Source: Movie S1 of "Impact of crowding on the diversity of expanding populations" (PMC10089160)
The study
The authors use microbial colonies, a microfluidic growth chamber, simulations and theory to ask how crowding affects the sizes of mutant clones in dense, growing populations.

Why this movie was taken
It is an example of the clone tracking experiment. Budding yeast (S. cerevisiae strain yJK10) fill a chamber that models the growing edge of a colony; cells that leave it are flushed away by flowing medium. Estradiol (1.6 nM) induces Cre-loxP recombination, which at random (about 1 in 1,000 cell divisions) switches a cell heritably from red (yEmRFP) to green (yEGFP) fluorescence, standing in for a neutral mutation. Left: green channel, so only switched cells are visible in the jam-packed population. Right: the same data after image processing (binarised); coloured circles label clones from a single switching event, one colour per event. 10X objective, 30 °C, one frame every 10 min; clock in h:min, 00:00 to 43:10. Scale bar 50 µm. Which edge of the frame is the population front is not stated.

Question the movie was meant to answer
Where do switched clones appear, and how do their size and position change over time?

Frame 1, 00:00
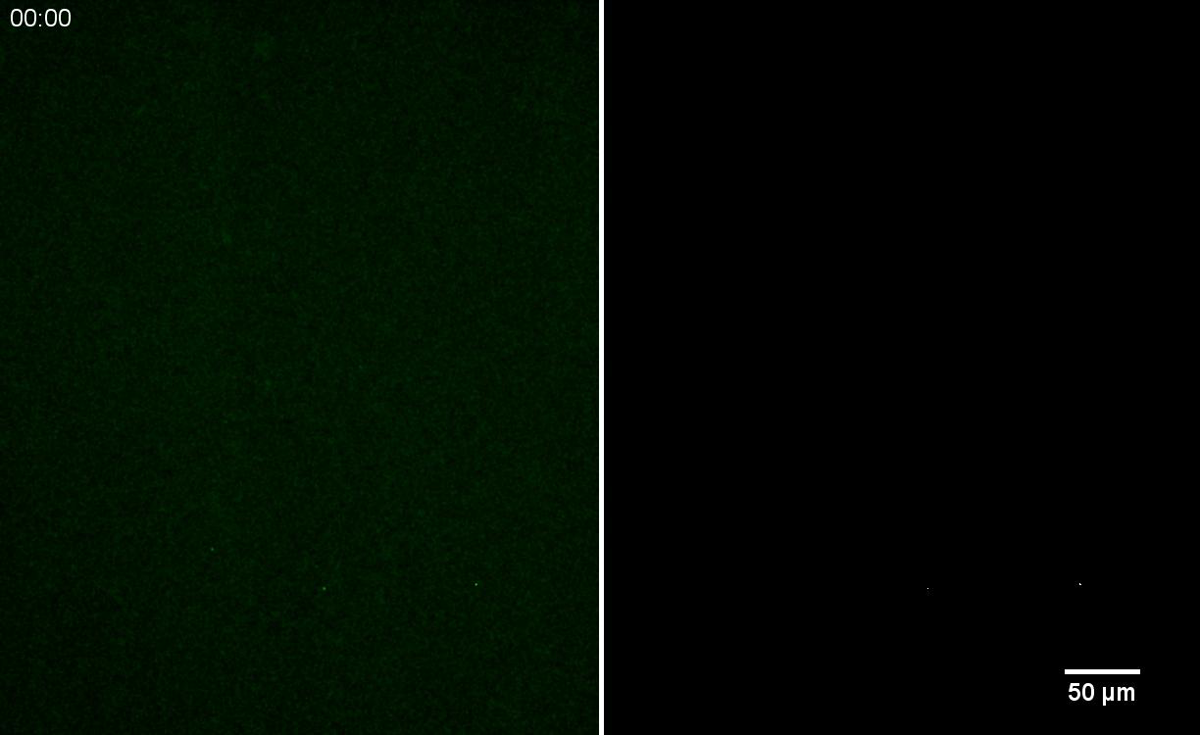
Budding yeast pack this chamber, each cell dividing by budding and pushing its neighbours because there is no free space. New volume can only be accommodated by cells moving toward the open front, where the medium flow carries them off, so a lineage's fate should depend on where it arises as well as on how fast it divides. Estradiol activates Cre, which in rare cells recombines the loxP cassette and swaps yEmRFP for yEGFP. Because the change is in the DNA, all descendants inherit it, and each switch founds a traceable clone that stands in for a neutral mutation. The experiment asks whether clones born deep in the crowd persist and grow, or are squeezed along and expelled.

At present almost the whole population is unswitched: the yEGFP channel shows only a dim, even background, probably autofluorescence plus camera noise, so the crowd itself is invisible here. Three faint points stand out, two of which survive binarisation, and none is circled as a clone. They look smaller than a typical yeast cell (about 5 µm), so they could be cells just beginning to accumulate yEGFP, but debris or hot pixels are equally possible. Growth and persistence in later frames would tell these apart. The direction of the front cannot be read yet.

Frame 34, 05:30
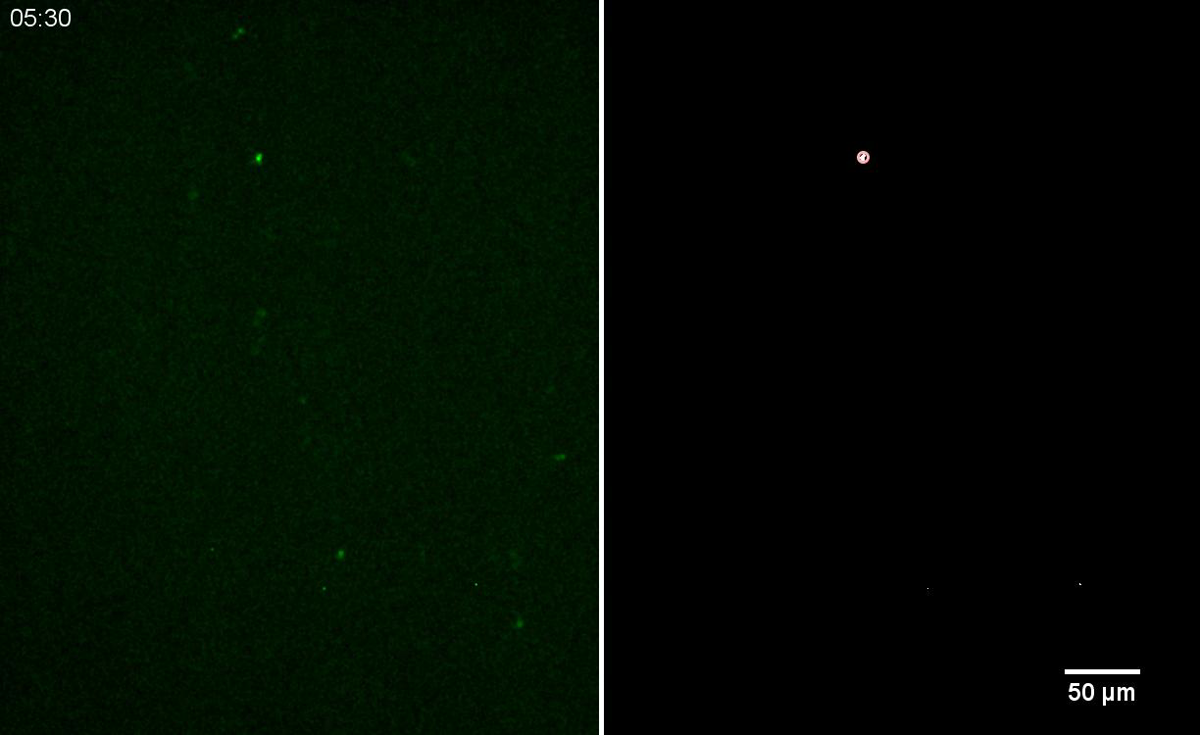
The crowd is flowing as its cells divide, and rare switched cells ride along with it. A dim patch, already faintly present near the back at 00:00, travels steadily toward the lower edge, speeding up from about 20 µm/h to about 60 µm/h. That acceleration fits growth throughout the chamber: each cell is pushed by all the new volume made behind it, so the front is probably at or beyond that edge. The patch stays dim, so it may be autofluorescent rather than switched.

One clone passed the detection threshold far downstream at 03:10 and was last marked at 04:00, close to the lower edge, presumably carried out while only a cell or two in size. The currently circled cell or small cluster lies well upstream; a fainter spot behind it at 04:40 is probably its precursor, brightening as yEGFP accumulates and matures. A second, mid-chamber spot was marked from 05:00 to 05:20 and then slipped below threshold, and several other weak spots remain unmarked.

Correction: the three original points have not moved through this flow, so they are not cells in the crowd, but probably hot pixels or stuck debris.

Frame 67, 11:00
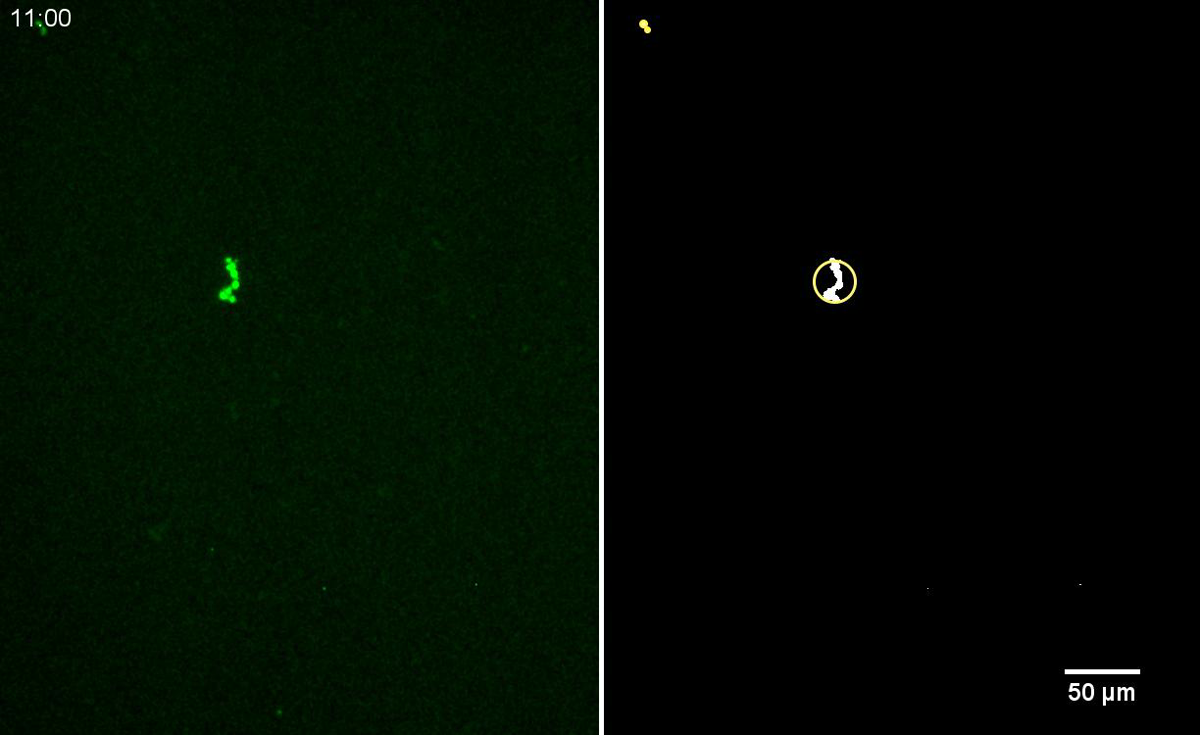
Birthplace within the crowd is now setting clone size. The clone first marked near the back at 05:50 visibly divides from one or two cells into a bright cluster by 11:00, its area growing from about 55 µm² at 07:00 to 250 µm², a doubling time near 1.8 h. Clones switched farther downstream grow too but have less time: the one circled at 05:30 reaches only a small group, roughly four or five cells, before it leaves between 09:10 and 10:00. By 11:00 no downstream clone is still marked; one weak spot near the exit may be a remnant.

Descent speeds rise roughly linearly with distance, from about 15 µm/h near the back to about 130–150 µm/h near the exit. If growth is uniform, that gradient implies a doubling time near 2 h, close to the clone's own, and the near-stationary zone lies close to the upper edge. Cells born there gain several extra divisions before expulsion. The large clone is drawing out into a string along the flow, probably because proliferation around it stretches it. Marked clones also slide sideways as they descend, so the crowd is not moving straight toward the front.

A new pair marked near the back may follow. Some weak spots left unmarked at 05:30 were later circled, so they were probably switched cells still accumulating yEGFP.

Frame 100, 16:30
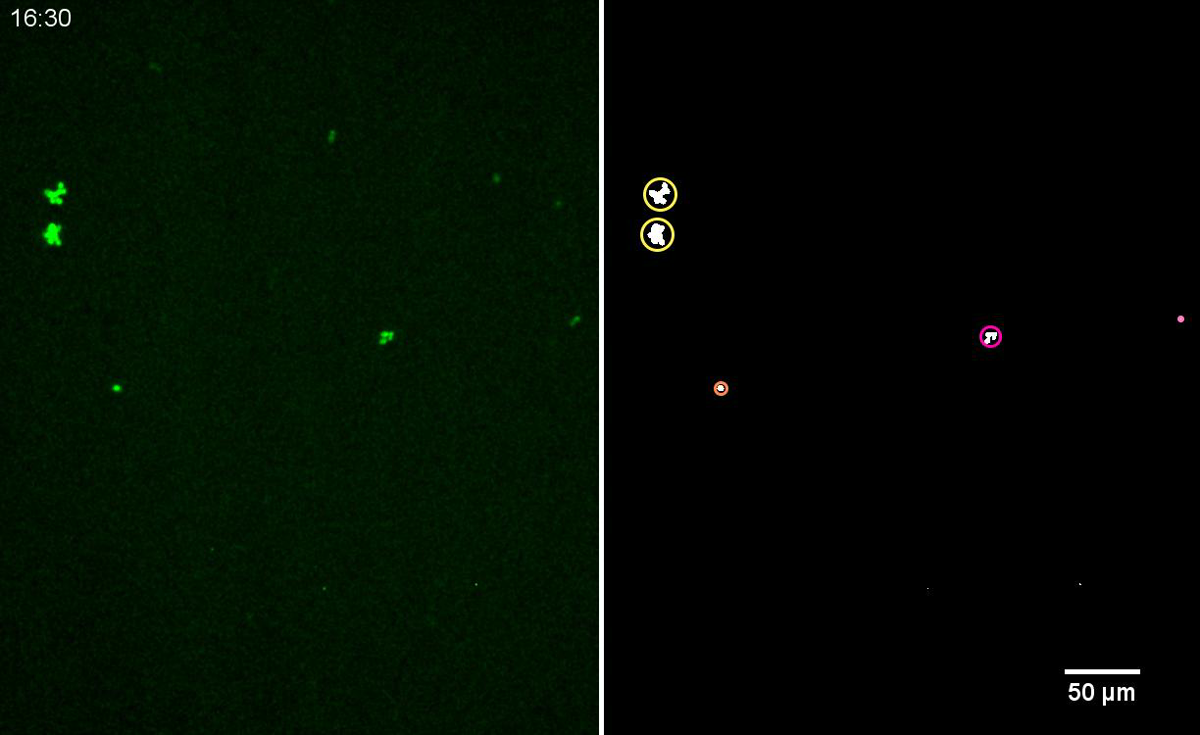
Growth is now stretching clones along the flow and breaking them up while they enlarge. The large clone lengthened from about 30 to 65 µm between 11:00 and 12:50 while its area rose from about 250 to over 400 µm², a doubling time near 2 h, so division and stretching went together. It split repeatedly into four to seven pieces and left between about 13:30 and 14:10. Its cells stayed in a narrow column, so unswitched cells, dividing or wedging in between, probably forced its members apart.

The pair near the back did follow: each cell has founded a compact cluster of perhaps five to eight cells, and the gap between them has opened to about 27 µm. Their descent quickened from about 11 to 40 µm/h, closely matching the doubling time inferred earlier, so cells near the back appear to divide about as fast as the rest.

Clones first detected mid-chamber around 12:00–12:50 left by about 15:00 with only a few cells each. Two later ones, farther downstream than the pair, are still small, and new faint cells upstream may be recent switches. At equal depth, clones on the side opposite the pair descend more slowly, so the flow is not uniform across the chamber.

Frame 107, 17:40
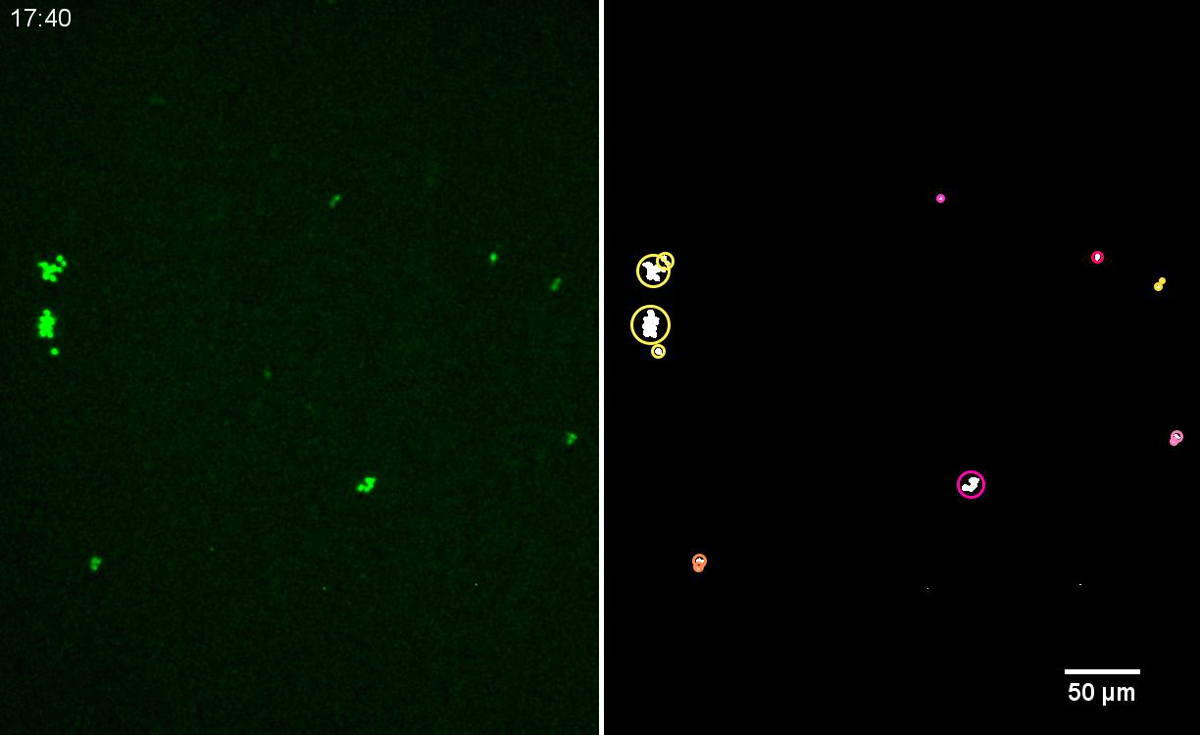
The crowd is now pulling apart the clone founded by the pair while that clone keeps dividing. Its bright area grows from about 290 to 420 µm² since 16:30, a doubling time near 2.2 h, and its members spread as fast: the gap between the two clusters widens from about 27 to 36 µm. From about 16:40–17:00 a cell at the downstream side of the lower cluster separates and moves ahead, while the upper cluster extends a short arm, marked as a separate fragment by 17:40. Unswitched cells, invisible here, are probably growing or wedging into these gaps, so a clone can fragment while gaining members.

Across all tracked clones, speed still rises roughly linearly downstream, from about 37 to 99 µm/h, giving a doubling time near 2.3 h, close to the clone's own growth. The most downstream cell becomes two or three as it nears the front, and the mid-chamber clone grows by about half while rearranging, but both will probably leave small.

Three weak spots, already present at 16:30, brightened enough to be marked. This supports gradual yEGFP accumulation after switching, so switches happen upstream of where clones are first detected.

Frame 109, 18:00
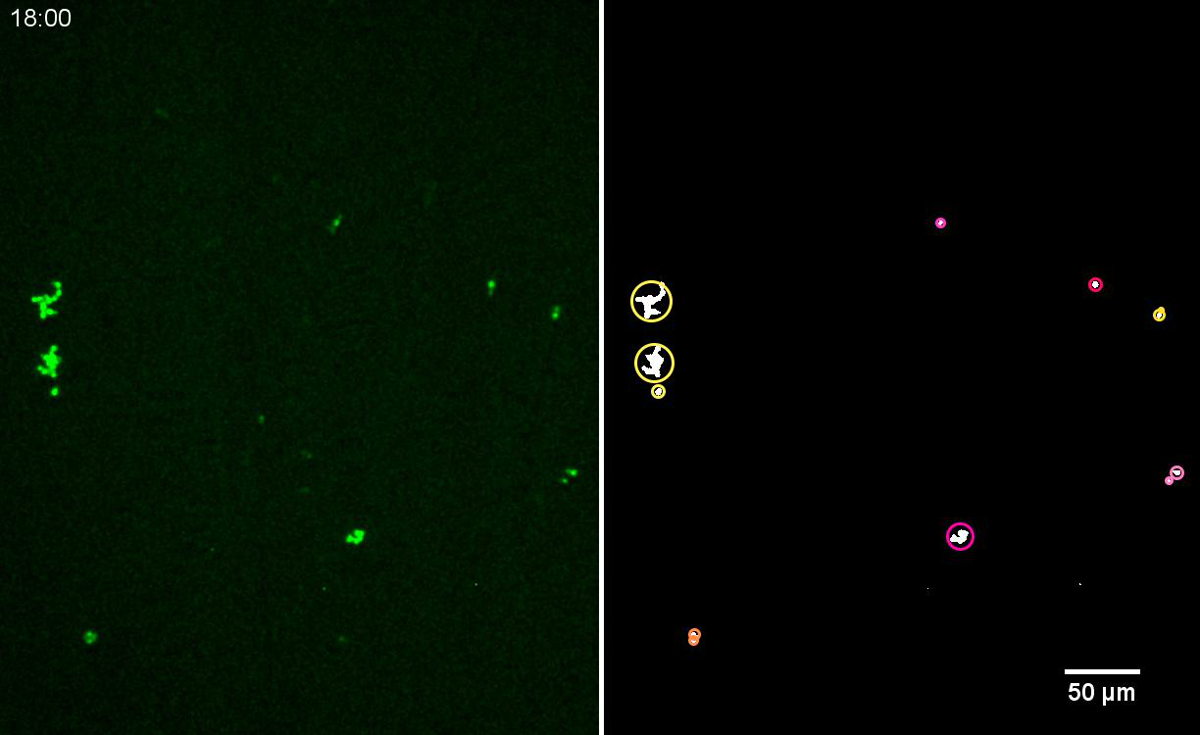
Division throughout the crowd is still carrying clones toward the front, enlarging and reshaping them together. The pair's clone gains about 13% in bright area in 20 minutes, and the gap between its clusters widens by a similar fraction, from 36 to 41 µm, as expected if switched and unswitched cells divide at the same rate. Speed climbs from about 27 µm/h for a faint spot near the back to about 150 µm/h for the most downstream clone, implying a doubling time near 1.8 h if growth is uniform. Over so short an interval this may differ from the earlier 2.3 h only through measurement scatter, and one clone at the far side lags, so flow is not uniform across the chamber.

The lower cluster changes from a compact column to a ragged outline, and the upper one extends branched arms, probably as its own cells bud and unswitched neighbours push between them. A small far-side clone separates into two bodies about 7 µm apart. The large downstream clone turns and shifts sideways without clear growth.

Correction: the upper cluster's arm, marked separate at 17:40, is continuous with it again, so no lasting fragmentation occurred there.

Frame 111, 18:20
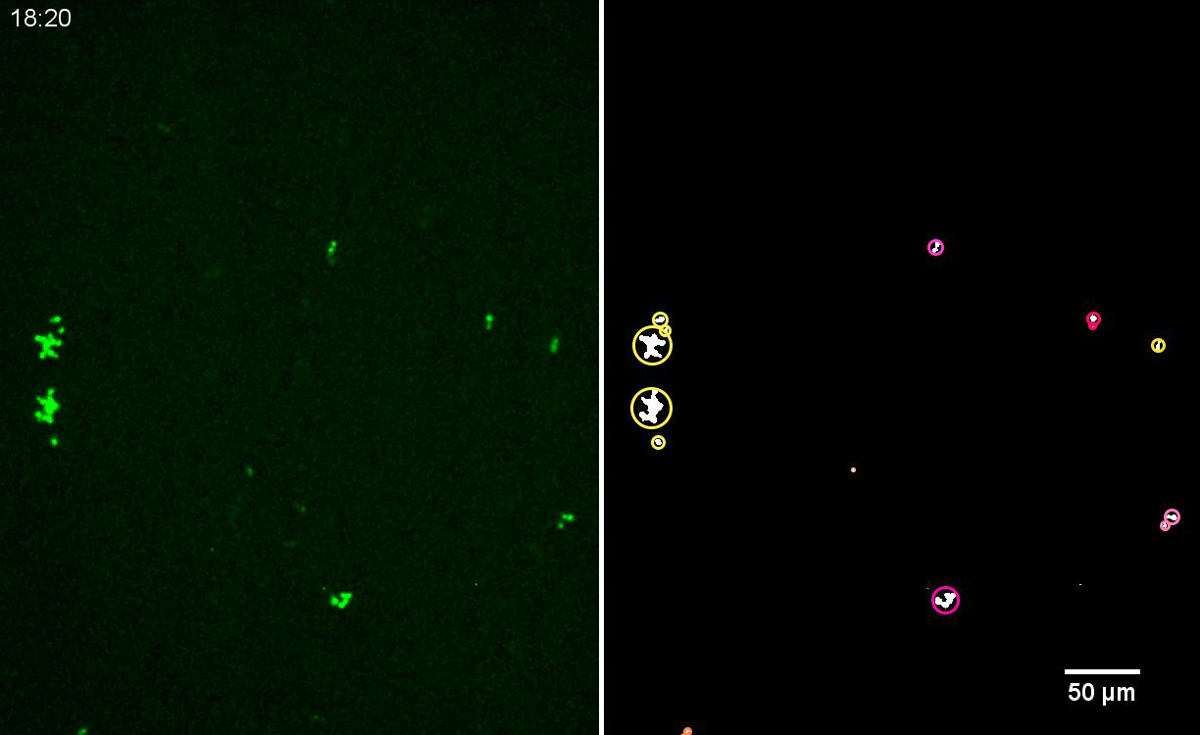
The crowd is now breaking up the clone founded by the pair. The upper cluster's arm sheds its tip at 18:10, and by 18:20 two small fragments trail the compact core. Below the lower cluster, the leading cell pulls ahead, from about 19 to 23 µm. Stretching flow and budding unswitched neighbours probably open these gaps, with no switched cells lost. The distance between cluster centres stays near 41 µm, partly because losing the arm shifts the upper centre downstream.

The most downstream clone accelerates from about 160 to 215 µm/h and is crossing the lower edge, still small. The overall speed gradient again suggests a doubling time near 1.8 h, although far-side clones still lag. The large downstream clone opens into a ragged arc without clear enlargement.

Two small upstream clones each now show a second bright body. Dim partners were already present, so yEGFP accumulation is at least as likely as division. A mid-chamber weak spot also passes threshold at 18:10, well after it was first visible.

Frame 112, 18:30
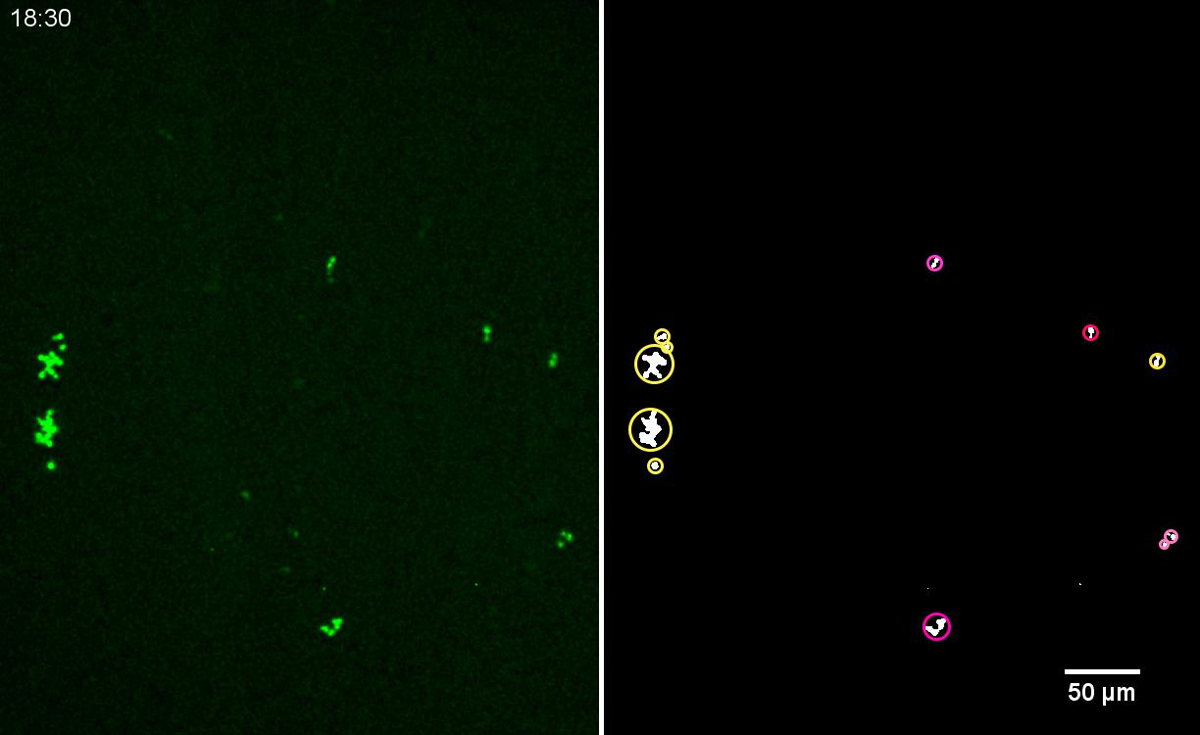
The front has now claimed another small lineage: the most downstream clone, crossing the lower edge at 18:20, is gone, having left with only a few cells. Behind it, growth keeps pushing the crowd outward. On the pair's side of the chamber, descent rises from about 29 µm/h for a faint spot near the back to about 93 µm/h for the pair's leading cell, giving a doubling time near 2.3 h if growth is uniform. The faster 1.8 h estimates were therefore probably scatter. Far-side clones still lag, so expulsion is slower there.

The pair's clone stretches slightly without new breaks: its clusters move from about 41 to 43 µm apart, and the shed fragments travel with it. The large downstream clone remains a ragged arc, carried sideways by about 6 µm without clear growth, probably by uneven pushing from unswitched neighbours.

The weak mid-chamber cell is no longer detected but remains faintly visible, moving downstream. It is still in the crowd, with yEGFP hovering near the threshold.

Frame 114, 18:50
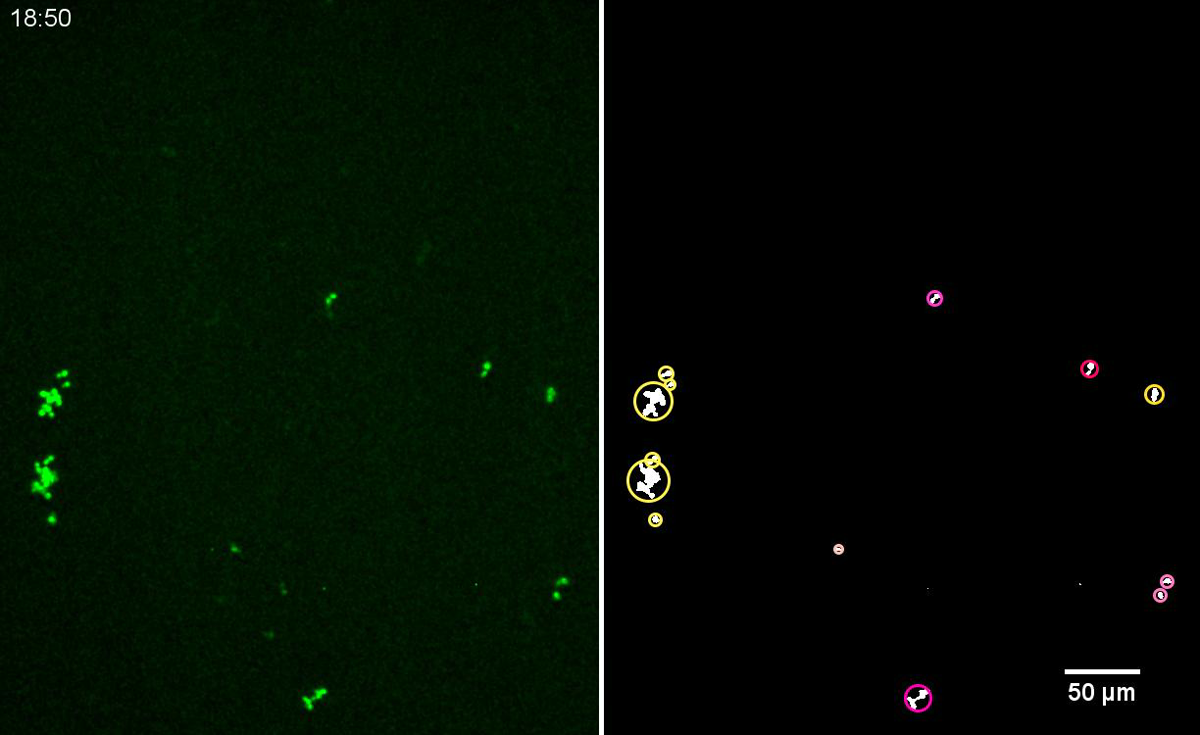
Growth across the crowd is still stretching the pair's clone faster than it visibly enlarges it. The two clusters move from about 43 to 53 µm apart, though some of that gain comes from the lower one losing its trailing tip, marked separately at 18:50. The tip lies so close to the cluster that the break may not last. Far-side cells also separate, from about 7 to 10 µm, probably as unswitched cells grow between them.

Descent rises from about 34 µm/h near the back to about 143 µm/h for the large downstream clone, keeping the inferred doubling time near 2.2 h. That clone briefly divides into two bodies at 18:40, rejoins, and is now close to the front without clear enlargement.

It drifts about 12 µm toward the pair's side, and three faint cells upstream drift similarly. The crowd there is therefore flowing obliquely as a body, so my earlier explanation of uneven pushing by neighbours was probably too local. One of those faint cells, probably the one lost at 18:30, passes threshold again.

